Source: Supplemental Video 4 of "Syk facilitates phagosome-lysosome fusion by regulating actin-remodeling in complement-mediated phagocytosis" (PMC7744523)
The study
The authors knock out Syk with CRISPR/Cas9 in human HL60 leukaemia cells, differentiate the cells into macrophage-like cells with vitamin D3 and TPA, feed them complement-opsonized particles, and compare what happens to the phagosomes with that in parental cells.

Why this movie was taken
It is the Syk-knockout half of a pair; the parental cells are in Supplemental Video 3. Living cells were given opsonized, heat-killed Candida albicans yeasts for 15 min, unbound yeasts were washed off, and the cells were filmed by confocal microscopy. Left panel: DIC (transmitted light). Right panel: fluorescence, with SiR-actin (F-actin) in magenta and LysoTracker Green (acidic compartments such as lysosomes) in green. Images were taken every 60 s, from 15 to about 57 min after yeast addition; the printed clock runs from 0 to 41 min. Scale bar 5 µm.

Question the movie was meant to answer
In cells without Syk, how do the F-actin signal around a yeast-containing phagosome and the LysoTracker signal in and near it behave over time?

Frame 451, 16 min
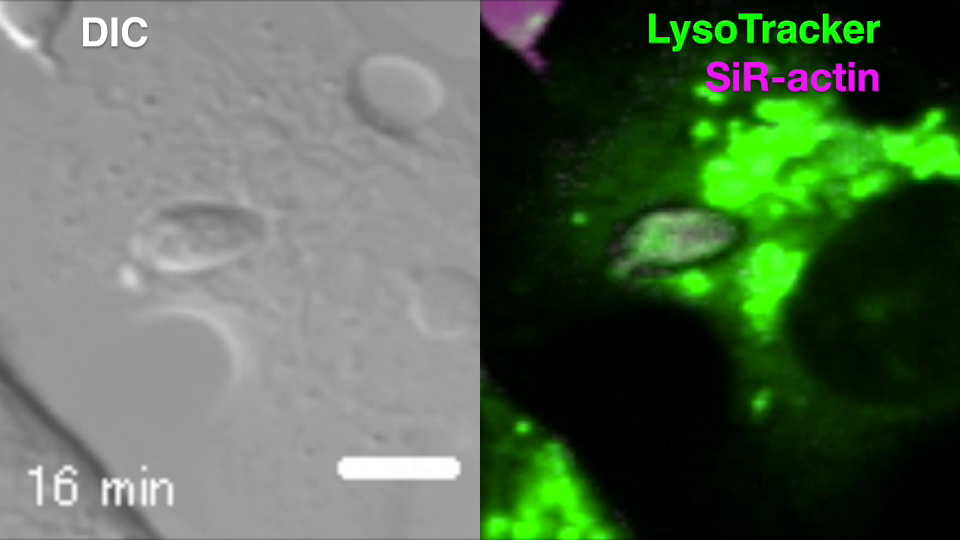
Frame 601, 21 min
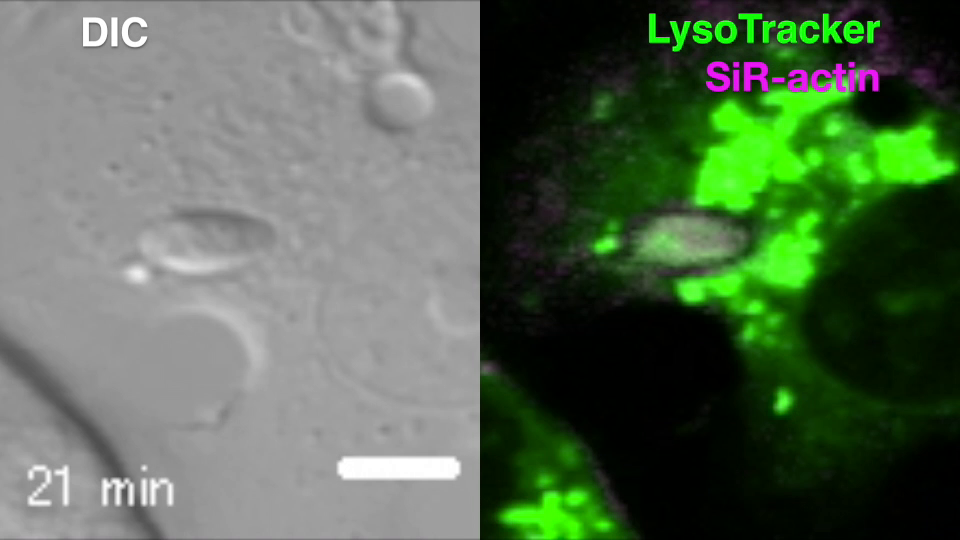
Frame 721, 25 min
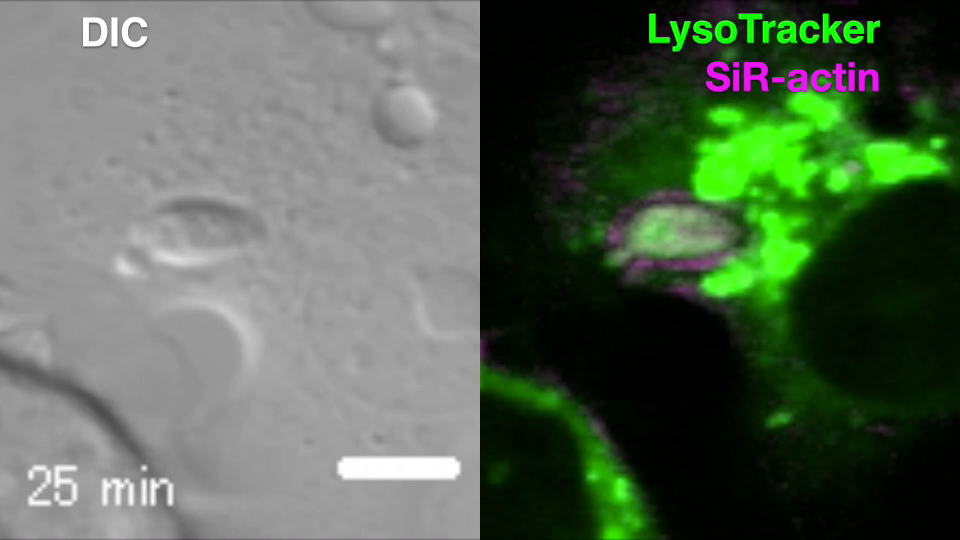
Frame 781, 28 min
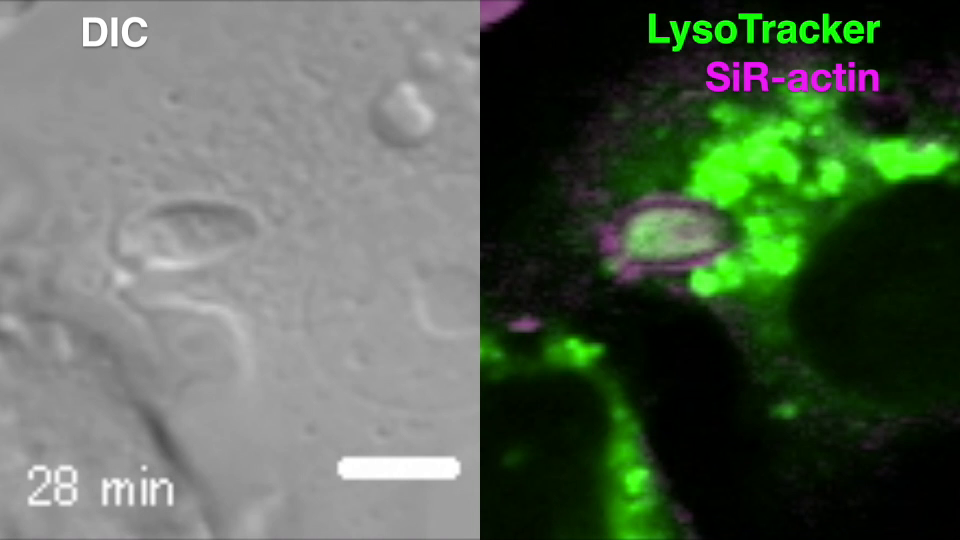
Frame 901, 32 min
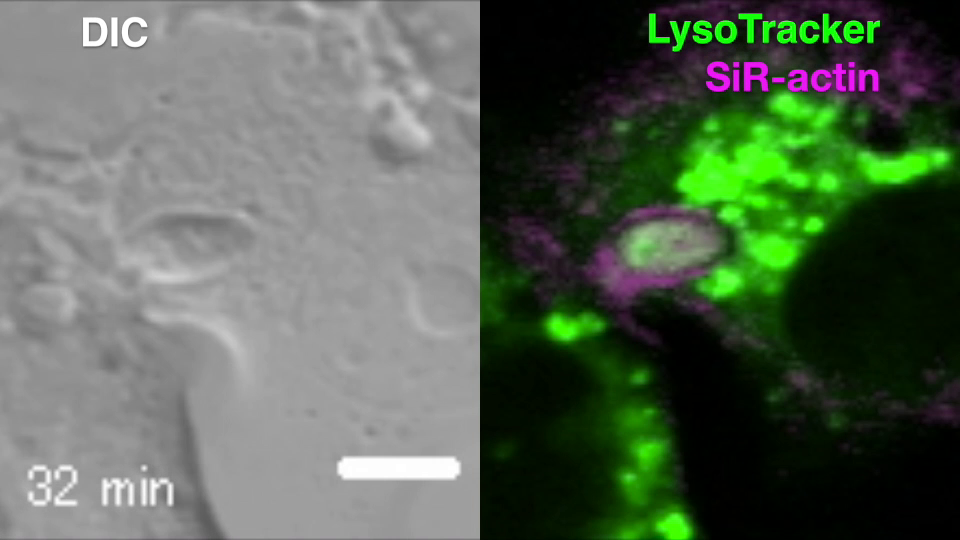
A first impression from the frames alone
A lysosome group seems to stay tethered to the phagosome for about 25 min without fusing. Seen: from about 15 min a LysoTracker-bright spot or small group sits against the same flank of the yeast. It changes shape, resolves into two or three vesicles near 28 min, and is still there at 41 min although the phagosome has shifted and tilted. The yeast does not brighten. Inference: co-movement suggests real tethering, which would place a Syk-dependent block after transport and docking, at fusion or content transfer. The nucleus-facing end next to it is nearly free of F-actin in both coat phases, so a local actin barrier explains this poorly. Different vesicles replacing one another remain possible at one frame per minute.

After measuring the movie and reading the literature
Lysosomes linger beside phagosome; tethering not shown
In one cell lacking Syk, bright acidic vesicles stay near one side of a swallowed yeast for about 25 minutes without the yeast turning acidic, but they slide about 2 micrometres along it and lie outside a returning actin shell, so a lasting tether is not shown.

The claim needs a test of co-movement, which came out against it step by step, and 3D imaging, faster sampling and a content-transfer marker, which this movie cannot give. Everything below is one phagosome in one Syk-knockout cell.

What is seen: a bright lysosome group lies near the lower, nucleus-side part of the yeast; the 45-60 degree window is occupied in 25 of 26 images from 14 to 39, and the yeast's own LysoTracker signal stays flat. A similar measurement detects the parental yeast filling with signal.

A 25-minute tether is not supported. Relative to the yeast the main spot slides about 1.8 µm towards the nucleus end, and the flank where it began is occupied in 9 of the first 10 images and 0 of the next 16. The gap to the yeast widens from about 0.25 µm to 0.5 µm and more, although dimming could inflate this. Its steps do not clearly follow the yeast's. Peak number changes, so identity is lost at one image per minute.

Some results go the other way. From image 28 the group keeps a steady angle while yeast and spot both drift down about 1 µm. A hold in the last 12 minutes is therefore not excluded.

Actin also matters to the argument. The nucleus-facing end is indeed nearly uncoated (0-11% cover), but the group sits beside it, where actin-dominant pixels cover 80-86% of the sector from image 22, seen between yeast and spot. So an actin barrier is not ruled out here. It is not proved either: around images 11-16 there is almost no coat at first and nearby lysosomes still do not acidify the yeast, and the parental yeast starts to brighten while part of its coat is visible. That actin displaces lysosomes, or that crowding holds them there, is inference; crowding is plausible because the main lysosome cluster is beside the phagosome in 26 of 26 images.

Long stays did not repeat in the one knockout zymosan phagosome measured (longest about 1.5 min).

The source paper already reports that lysosomes approach knockout phagosomes but fail to fuse, with transport intact (Fig. 3d), and attributes this to returning actin. A review describes both barrier and docking roles for actin. What remains new is the sliding and dwell of one group; stable tethering stays unproven. Fig. 4, the jasplakinolide panels and supplement pages 2-7 were not viewed.

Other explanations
1. Long-lived docking with fusion blocked (first reader). For: proximity in 25 of 26 images, flat yeast signal, late co-drift and steady angle, similar consecutive patches (median NCC 0.95). Against: 1.8 µm slide, no clear step co-movement, wider gap, actin between. About 15%; a stable hold in the last 12 min is less excluded than one of 25 min.
2. Different vesicles replacing one another at a favoured place. For: peak number changes and peaks appear and vanish; one image per minute cannot keep identity. Against: late images resemble one continuous vesicle. About 18%.
3. Vesicles in another plane, or fusion without LysoTracker gain. Single plane, saturated display: untestable here. About 7%.
Tests the tether needs and that cannot be run here: 3D position, faster sampling, a lysosomal content-transfer marker, and tether-protein staining. The test that could be run (step co-movement) came out against it.

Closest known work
Nearest: PMC7744523 (source; text and Figs 3, 5a-c opened): lysosomes come close and do not fuse in Syk-KO. Left as new: only the dwell and sliding of one lysosome group beside one phagosome.
PMC7946854 (review, passages opened): actin coats as a physical barrier to phagosome-lysosome contact, actin also helping docking; tethering precedes SNARE assembly. No Syk-KO dwell data in passages read.
PMC5964189 (passages opened): states that loss of Syk activity interrupted phagolysosomal fusion of fungal phagosomes in earlier work; Dectin-1, no lysosome tracking in passages read.
PMC12143387 (not opened; search abstract only): HOPS-dependent tethering lock of autophagosomes and lysosomes after Syntaxin17 loss in Drosophila.

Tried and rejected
Colour segmentation of the yeast failed in many images and was replaced by a fixed-size ellipse fit checked by overlay. The first nucleus script crashed; its replacement varies in radius from 91 to 145 px, so nucleus comparisons carry little weight. The neighbouring-cluster patch reference is also re-centred by hand, and spot-neighbour step correlation is weak (0.10, 0.33), so common drift is not shown either. A search for an actin/docking bead paper found no closer match.

